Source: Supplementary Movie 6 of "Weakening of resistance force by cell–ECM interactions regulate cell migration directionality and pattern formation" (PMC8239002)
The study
The authors seed normal human bronchial epithelial (NHBE) cells in defined shapes on a dish, using a microfabricated PDMS stencil that is then removed, and film them to test how the surrounding extracellular matrix affects collective migration.

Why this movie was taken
Companion movies film circular patterns without and with a Matrigel cover. This one films NHBE cells with the cover, seeded in various geometric patterns. After the stencil was removed, growth factor-reduced Matrigel was laid over the cells and gelled, then medium was added. Images appear to be phase contrast, with no fluorescent marker. The methods give live imaging every 5 min. The movie opens with a title card; the different patterns probably follow one after another, so the clock may restart (unsure). The printed clock appears to be hours:minutes and reads 60:10 in the last frame. A white scale bar is at lower right; its length is not given for this movie.

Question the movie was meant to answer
How do Matrigel-covered cells move over time relative to the area where they were seeded, and does the starting shape matter?

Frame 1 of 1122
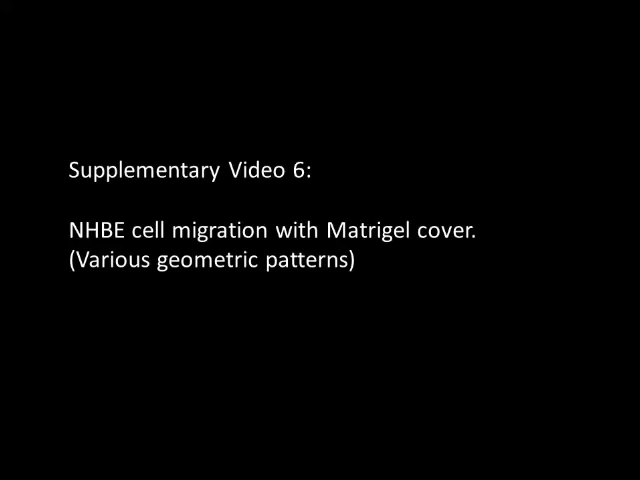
Normal human bronchial epithelial cells are primary airway cells, probably rich in basal-like progenitors under these culture conditions. In other epithelial work, such cells bind neighbours through E-cadherin junctions coupled to actomyosin, and grip matrix through integrins. When a sheet gains a free edge, edge cells usually polarise, extend Rac-driven lamellipodia and pull followers outward, while contact between cells suppresses protrusion in the interior.

Here the stencil sets the shape of each colony, and lifting it frees the edge without wounding cells. The Matrigel laid on top then adds laminin, collagen IV and other basement-membrane components to the side of the cells that would normally face the airway lumen. Cells can therefore engage matrix above as well as the dish below. That could confine them, change their traction and polarity, or let them pull on a soft, deformable gel and sense one another through it. The experiment asks whether covered colonies spread out, stay put or gather together, and whether corners and long sides bias that movement.

The opening frame is only a title card naming NHBE cells, the Matrigel cover and various geometric patterns. No cells are visible, so the colonies' starting shape, density and motility cannot yet be judged.

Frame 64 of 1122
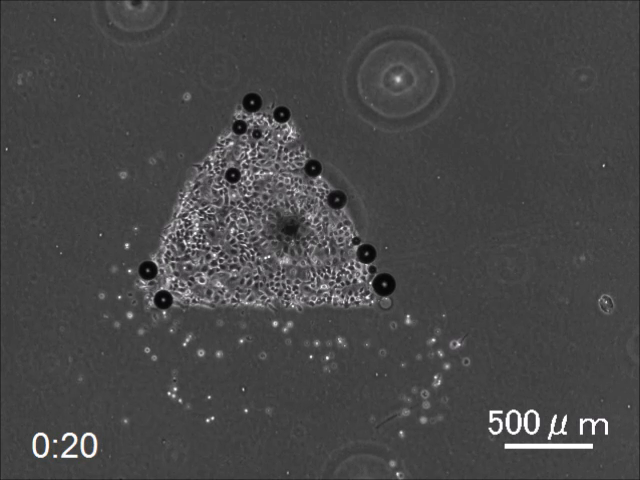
At 20 minutes on the clock, the bronchial cells form a nearly confluent triangular colony about 1.4 mm along its base by the 500 µm scale bar, and they still hold the stencil's outline. Polygonal cells pack closely in the interior, as an epithelium joined by cell-cell adhesions would. Some cells along the base and sloping sides lie lengthwise along the edge, perhaps an imprint of the stencil wall or of tension along the margin. No broad lamellipodia or leader-cell fingers are resolved, so the newly freed edge has not yet visibly broken into outward migration. Edge cells probably need time to polarise and to engage integrins with the Matrigel above.

The dark spheres, mostly along the margin, are probably air bubbles trapped under the gel. The bright specks outside are probably loose or dying cells and debris rather than emigrants. With only one image of this colony, its movement cannot yet be judged; this triangle is the baseline.

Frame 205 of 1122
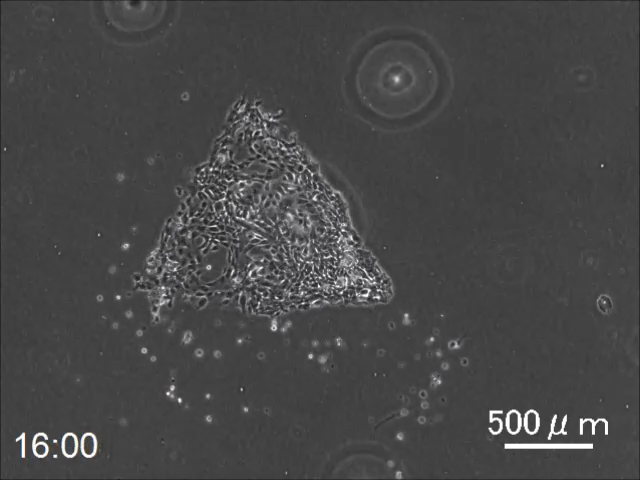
The bronchial cells are highly motile but stay almost entirely within the triangle where they were seeded. By 2:45 the interior has split into gaps crossed by strands of cells, probably because cells pull together through actomyosin and cell–cell junctions. The gaps merge, and by 10:40 a wide notch cuts through the left flank, almost separating the apex from the base. Elongated cells then stream back in, bridging the notch after 13:20 and rebuilding most of the flank by 16:00, close to its original line. Such quick refilling favours rearrangement over cell death.

Cells therefore enter empty ground inside the old footprint but barely pass its edge, which weakens my suggestion that edge cells merely needed time to polarise. Perhaps the gel adheres to bare dish outside but leaves a passable space where cells had been, or the cells follow matrix they deposited there. These frames cannot separate the two. The dark spheres' disappearance supports their being bubbles.

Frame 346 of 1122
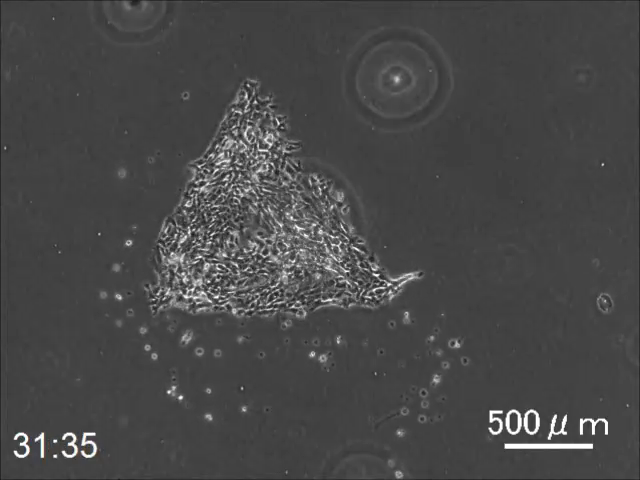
The bronchial cells redistribute as a group inside the triangle, and their shared drift reverses. Until about 22:00 the whole sheet drifts toward the right corner at roughly 10 µm/h, crowding it and leaving the left side sparse. A gap opens along the left of the base, holding only isolated cells, and by 26:25 the left corner is joined only along the left flank, by a belt several cells wide. From about 24:00 the sheet drifts the other way, at nearly 20 µm/h by 28:00 to 31:35, and cells refill the gap by 29:05. By 31:35 the left side is dense and the upper right flank has drawn inward. This sloshing resembles the collective oscillations of other confined epithelia, with junctions probably coordinating neighbours. Division may add to the density but could not alone explain the reversal.

The right corner sends out cells that by 31:35 form a tapered strand about 150 µm long. The apex first frays and draws back, then refills only to about its seeded tip. My earlier view of a nearly impassable edge therefore softens at one corner: the straight sides mostly hold, while that corner may concentrate traction or be where cells breach the gel–dish contact.

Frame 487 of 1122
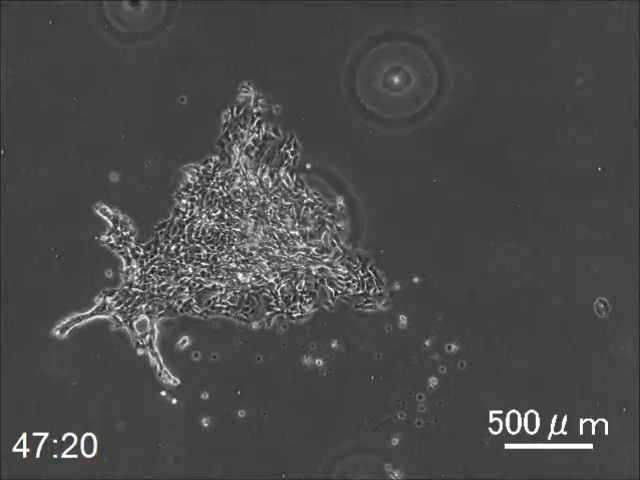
The bronchial cells now invade beyond the old footprint as branching multicellular cords, almost all from the left corner, as the sheet drifts toward that corner. That leftward drift, nearly 20 µm/h until about 35:00, fades by about 41:00. A short bud leaves the left corner by 34:15, the corner broadens, and by 39:35 it has split into three prongs. These lengthen while still joined to the colony, and by 47:20 the longest tip lies roughly 500 µm beyond the original corner, an average advance of about 30 µm/h. Arriving cells may load this corner; tip cells probably pull on or remodel the Matrigel, and followers use the opened path. The smooth concave margins between prongs suggest tension along the edge. Cells also close around a small gap between two prongs, leaving a ring.

The opposite side thins. The right corner's strand is lost by 34:15, a new one forms by about 36:00 and leaves isolated cells behind as it draws back, and by 42:00 to 45:00 the right flank has opened into gaps crossed by sparse, elongated cells. Cells have refilled much of this by 47:20, with the corner strands withdrawn. Corners therefore allow exit without guaranteeing invasion; persistence may need a supply of followers or a weakened gel–dish contact. The base largely holds its line.

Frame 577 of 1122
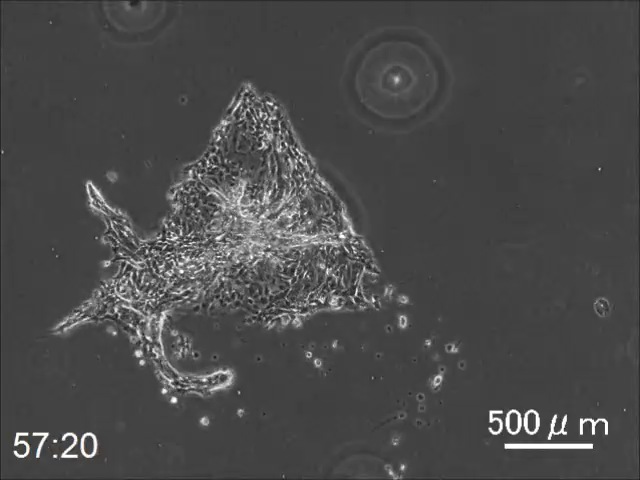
The bronchial cells keep feeding invasion through the left corner, but each cord now behaves differently. The cord nearest the base turns after about 50:40 and hooks beneath the colony, its tip gaining roughly 250 µm by 54:40, about 60 µm/h or twice the earlier average; it then stalls with a blunt, thickened tip. It may be steered by looser gel, by tension along its smooth inner edge or by attraction to the colony. The upper cord gains about 160 µm, mostly after 55:20, while the outermost advances until about 53:00 and then retracts to near its starting point. Lengthening is therefore intermittent, as in branches of human mammary organoids, whose leading cells move back and forth while tension remodels collagen (PMC8115695). The ring between prongs closes.

Inside, cells between centre and left corner align lengthwise by 52:30–54:00. From about 54:00 cells on both sides move inward, and by 57:20 strands radiate from a bright central focus and reach the right flank. Cells are probably contracting and piling up there, though division could also add crowding.

Cells also refill the ragged apex and straighten the right flank, whereas the right corner's spike extends by 52:30 and withdraws again. The footprint still guides the flanks; lasting escape remains local.

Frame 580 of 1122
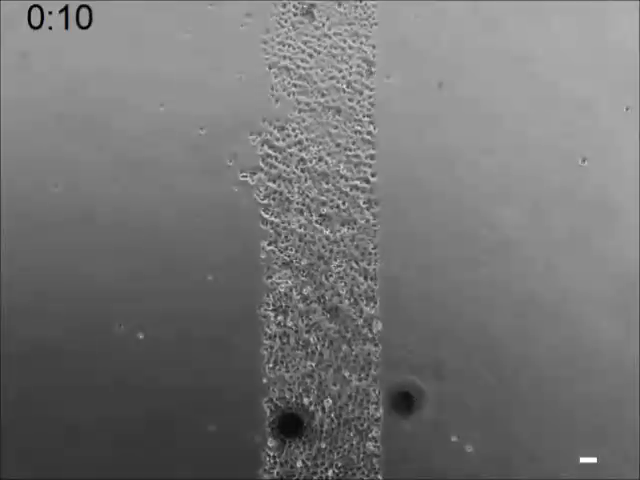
A new culture starts here: bronchial cells 10 minutes into the recording fill a long band that runs out of view at both ends. The triangle was last seen at 57:35 with its cords and central focus essentially unchanged, so it ended with local invasion from one corner and most of its flanks held.

The band's cells are small, compact and closely packed, with no resolved lamellipodia or fingers, probably because they have only just gained free edges. One margin is nearly straight, while the opposite one is notched, with a few cells lying just outside it, probably from uneven seeding or stencil removal rather than migration this early. The coarser relief of cells toward one end may reflect uneven illumination.

With no corners in view, this shape tests whether straight sides alone can confine cells, or whether the notch becomes a breach point. The band is roughly six to seven scale-bar lengths wide, but the bar is unlabelled here, so absolute distances remain uncertain.

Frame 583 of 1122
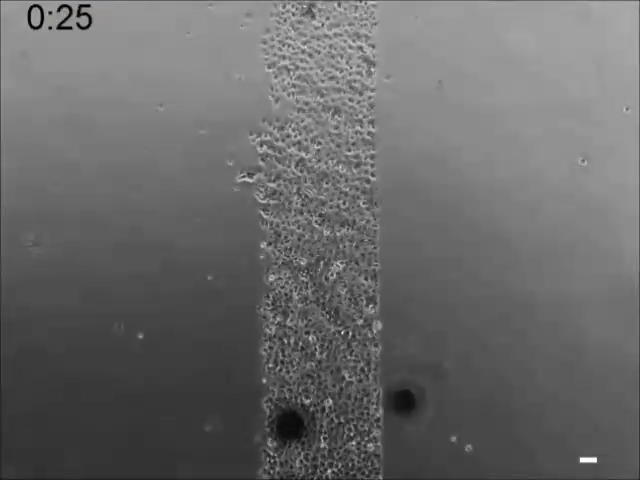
The bronchial band holds its seeded shape over these 15 minutes: both margins and the notch stay where they were, and no lamellipodia or fingers are resolved. This is expected so soon after release. At the triangle's fastest sustained cord pace, tens of micrometres per hour, a front would gain no more than about a cell length, so this interval cannot yet tell confinement from a slow start.

The small group of outlying cells beside the notched margin also keeps its place and its drawn-out form; it only looks sharper because the lighting changed. These cells are probably attached, or at least settled, just outside the seeded edge, but nothing yet shows them spreading or joining the band. Inside, cells remain tightly packed, with no gaps like those that opened in the triangle within hours.

The relief across the band has softened along with the background shading, which supports my earlier reading of it as an illumination effect rather than a difference in cell height. The bare dish beyond the straight margin remains empty of migrating cells.

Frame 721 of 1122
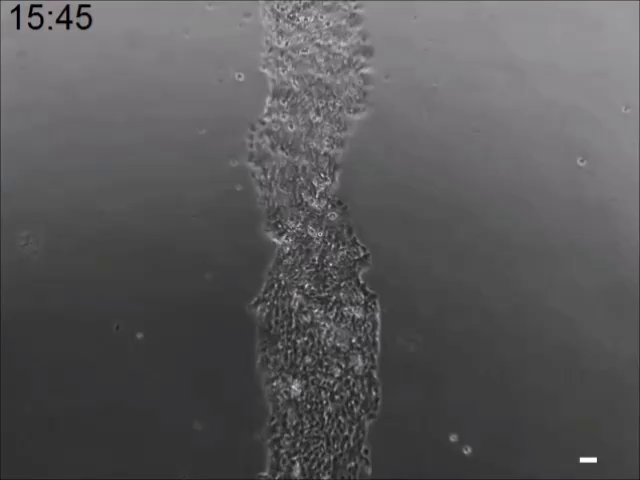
The bronchial cells are now collectively motile inside the band, so its early stillness was a slow start rather than immobility. By 5:30 a small gap opens near the straight margin, with elongated cells curving around it, and it closes by 10:40. Both flanks draw inward at different levels by 8:10, most deeply along the upper part of the straight side, which retreats about two scale-bar lengths and leaves a few rounded cells on the old edge. The visible band shrinks to roughly four fifths of its seeded area by about 9:00. Cells then return: the lower part of the notched side refills by 13:05 and a deep bay in the opposite flank by 15:45, when the area is back near nine tenths, while a new waist forms farther along.

This alternation suggests contractile cells pull neighbours through their junctions, then stream back into vacated ground, as in the triangle. From about 14:00 the lower cells align lengthwise and begin to drift along the band, toward the end nearer the notch. A bubble overlay one retracting site and may have disturbed it, but other flanks retracted too.

The refilled edges stop near their seeded lines, and the original notch has not become a breach. Straight margins alone can therefore confine cells, at least so far.

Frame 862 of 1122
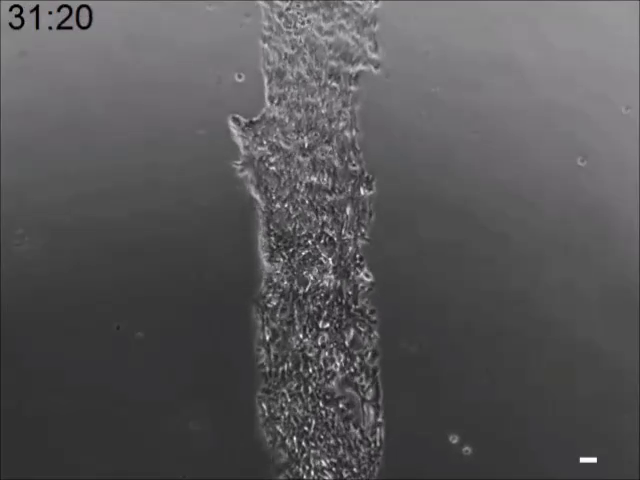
The bronchial cells now stream lengthwise along the band, and they show the first candidate breach of a straight side. From about 21:00 most of the core moves toward the notched end at about half a scale-bar length per hour, while loose cells outside stay put. Cells low on the straight margin move more slowly or even the opposite way. Alignment with the long axis therefore reflects flow, perhaps because cells in an open-ended strip share one polarity, and refilling is partly the arrival of cells from upstream. Cells fill the upper bay by 18:25 and the waist by 21:05. By 26:15 the straight side has drawn inward lower down; elongated cells reclaim this ground by 28:55 as strands along the old line, enclosing gaps, one of which persists at 31:20. They may follow deposited matrix or the gel's edge.

On the notched flank, a blunt bud forms by 28:55 and by 31:20 protrudes about two scale-bar lengths, onto ground where a few loose cells had sat. The straight flank near its level draws inward meanwhile, so this part of the band may shift sideways as well as advance. The loose cells may have marked a weak gel–dish contact or left adhesive matrix. This qualifies my view that straight margins suffice for confinement, although the bud may yet retract, as several of the triangle's outgrowths did.

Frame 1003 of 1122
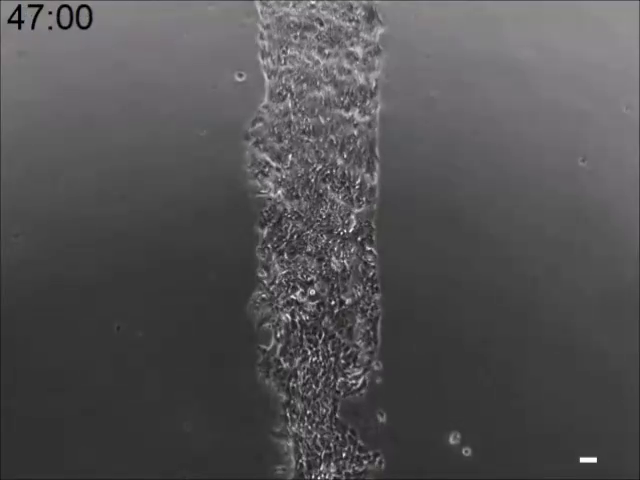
The bronchial band still contracts and refills at its margins while its core keeps streaming toward the notched end at about half a scale-bar length per hour, and its candidate breach fails to become an invading cord. The bud holds until 34:00, then shrinks to a low bulge by 36:40. By 42:00 most of its cells have drawn back, leaving a few isolated ones outside. Cells return by 44:30, and at 47:00 the bulge extends only about one scale-bar length past the flank. This reuse of the same patch fits ground left permissive by deposited matrix or loosened gel, but without the sustained advance of the triangle's corner cords; most cells pass by along the band instead.

On the opposite side, cells refill the upper indentation and rebuild a nearly straight edge on the seeded line. Farther down, a gap reopens from 36:40, is bridged by strands around 42:00–44:30, then gives way. By 47:00 both lower flanks have drawn in, leaving a waist under half the band's width with lengthwise-aligned cells. They are probably under tension, but the waist also lies on the upstream side, where the stream may carry cells away faster than others replace them. Stragglers still mark the old edge, so the footprint may yet guide refilling.

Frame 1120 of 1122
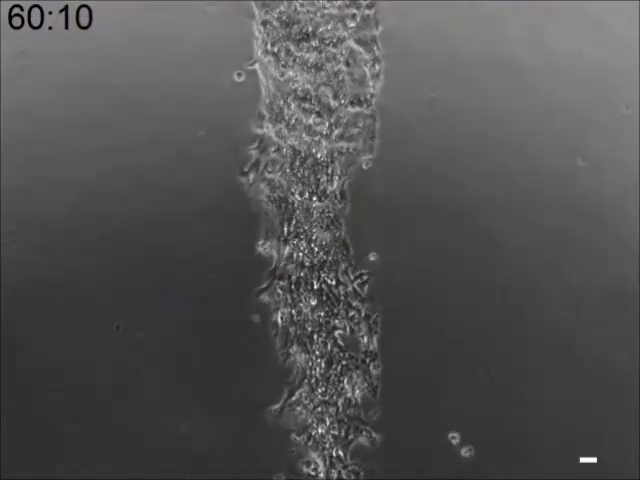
The bronchial band ends still confined, streaming lengthwise and increasingly narrowed, with cells leaving some flanks faster than they are refilled. Cells first close the lower gap on the originally straight side by 51:15, stopping near the seeded line. From 53:30 gaps reopen farther up that flank. By 57:55 elongated cells span them as rings and strands, which by 60:10 have partly collapsed into the band, leaving a deep indentation and a few rounded cells near the old edge. The opposite lower flank stays drawn in throughout, with only spindly cells reaching into the vacated ground, so refilling is not guaranteed.

The visible band covers a little under nine tenths of its seeded area, and bright, lengthwise-aligned cells in its core still move toward the notched end. Contractile crowding, with tension transmitted through junctions, probably draws the flanks in, but the upstream half may also be losing more cells to the stream than it receives; some cell loss cannot be excluded. The bulge reaches about one and a half scale-bar lengths and is ragged by the end.

Covered cells therefore mostly move within their seeded area, sloshing across the triangle but running one way along the band. Sustained cords left only the triangle's corner, suggesting shape matters, but one example of each cannot prove it.

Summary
Bronchial epithelial cells under Matrigel behave as motile, probably contractile collectives: neighbours likely pull on one another through junctions while integrins grip dish, gel and deposited matrix. In the triangle, gaps open by 2:45, a notch nearly cuts off the apex by 10:40, and cells rebuild that flank by 16:00. The whole sheet drifts toward the right corner at about 10 µm/h until 22:00, then reverses at nearly 20 µm/h. The right corner repeatedly sends out strands that withdraw. From about 34:15, while the drift runs left, the left corner buds and branches into multicellular cords; the longest reaches roughly 500 µm beyond the corner by 47:20 as the right flank thins and refills. One cord later hooks beneath the base and stalls, another retracts, and cells converge on a bright central focus by 57:20.

The band starts still, shrinks to about four fifths of its area near 9:00, then refills toward its seeded lines. From about 21:00 to the end its core streams one way along the band, at about half a scale-bar length per hour (roughly 50 µm/h if the bar is 100 µm, as in a companion movie with a bar of the same length on screen). Its one bulge never becomes a cord, and by 60:10 the band is narrowed with ragged flanks.

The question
The movie answers this partly. Covered cells move vigorously, but mostly withdraw into and reoccupy the area where they were seeded. In the triangle, the flank opened by 10:40 is rebuilt by 16:00, and most sides hold at 31:35 (frame 346); later cords help make the occupied area roughly a third larger than early on (frame 577). The band's margins at 0:10, 15:45 and 60:10 (frames 580, 721, 1120) show inward movement with little escape. The companion circle without Matrigel expands evenly all round and nearly fills the field by 42 h, while the covered circle retracts, refills and later sends out a local cord. This supports a role for the cover, though each condition is one colony. Shape seems to affect the pattern of motion, back and forth in the closed triangle and one way in the strip, but the covered circle has no corners and still forms a cord, so corners are not required for escape.

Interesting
First, vacated ground is refilled, often by elongated cells along the old boundary (band, 28:55). In a companion movie, single covered cells leave a thin curved track and others run along it again, which fits reuse of a deposited path or a space moulded in the gel. Uncovered colonies cross the former edge of a PDMS membrane in another companion movie, so such an edge alone need not stop them. I am confident of the refilling, unsure of the cause. Staining for laminin-332 and fibronectin, and imaging fluorescent beads in the gel, would help.

Second, invasion is local and starts while the sheet drifts toward the corner that gives way. Arriving cells may load a weak spot in the gel, and a corner may only help. Confidence in a geometric cause is low. Replicate triangles with varied angles, traction microscopy and protease inhibition would test it.

Third, drift reverses in the triangle but persists in the band. Shared polarity in an open-ended strip could sustain flow, and the narrowing upstream could reflect export of cells as well as contraction. Confidence is high for the stream, low for its cause. A companion three-dimensional view at 24 h under Matrigel shows stacked nuclei, so bright foci may be piled cells. Nuclear tracking, division and death reporters, closed versus open strips, and blebbistatin or E-cadherin blocking would test these ideas.

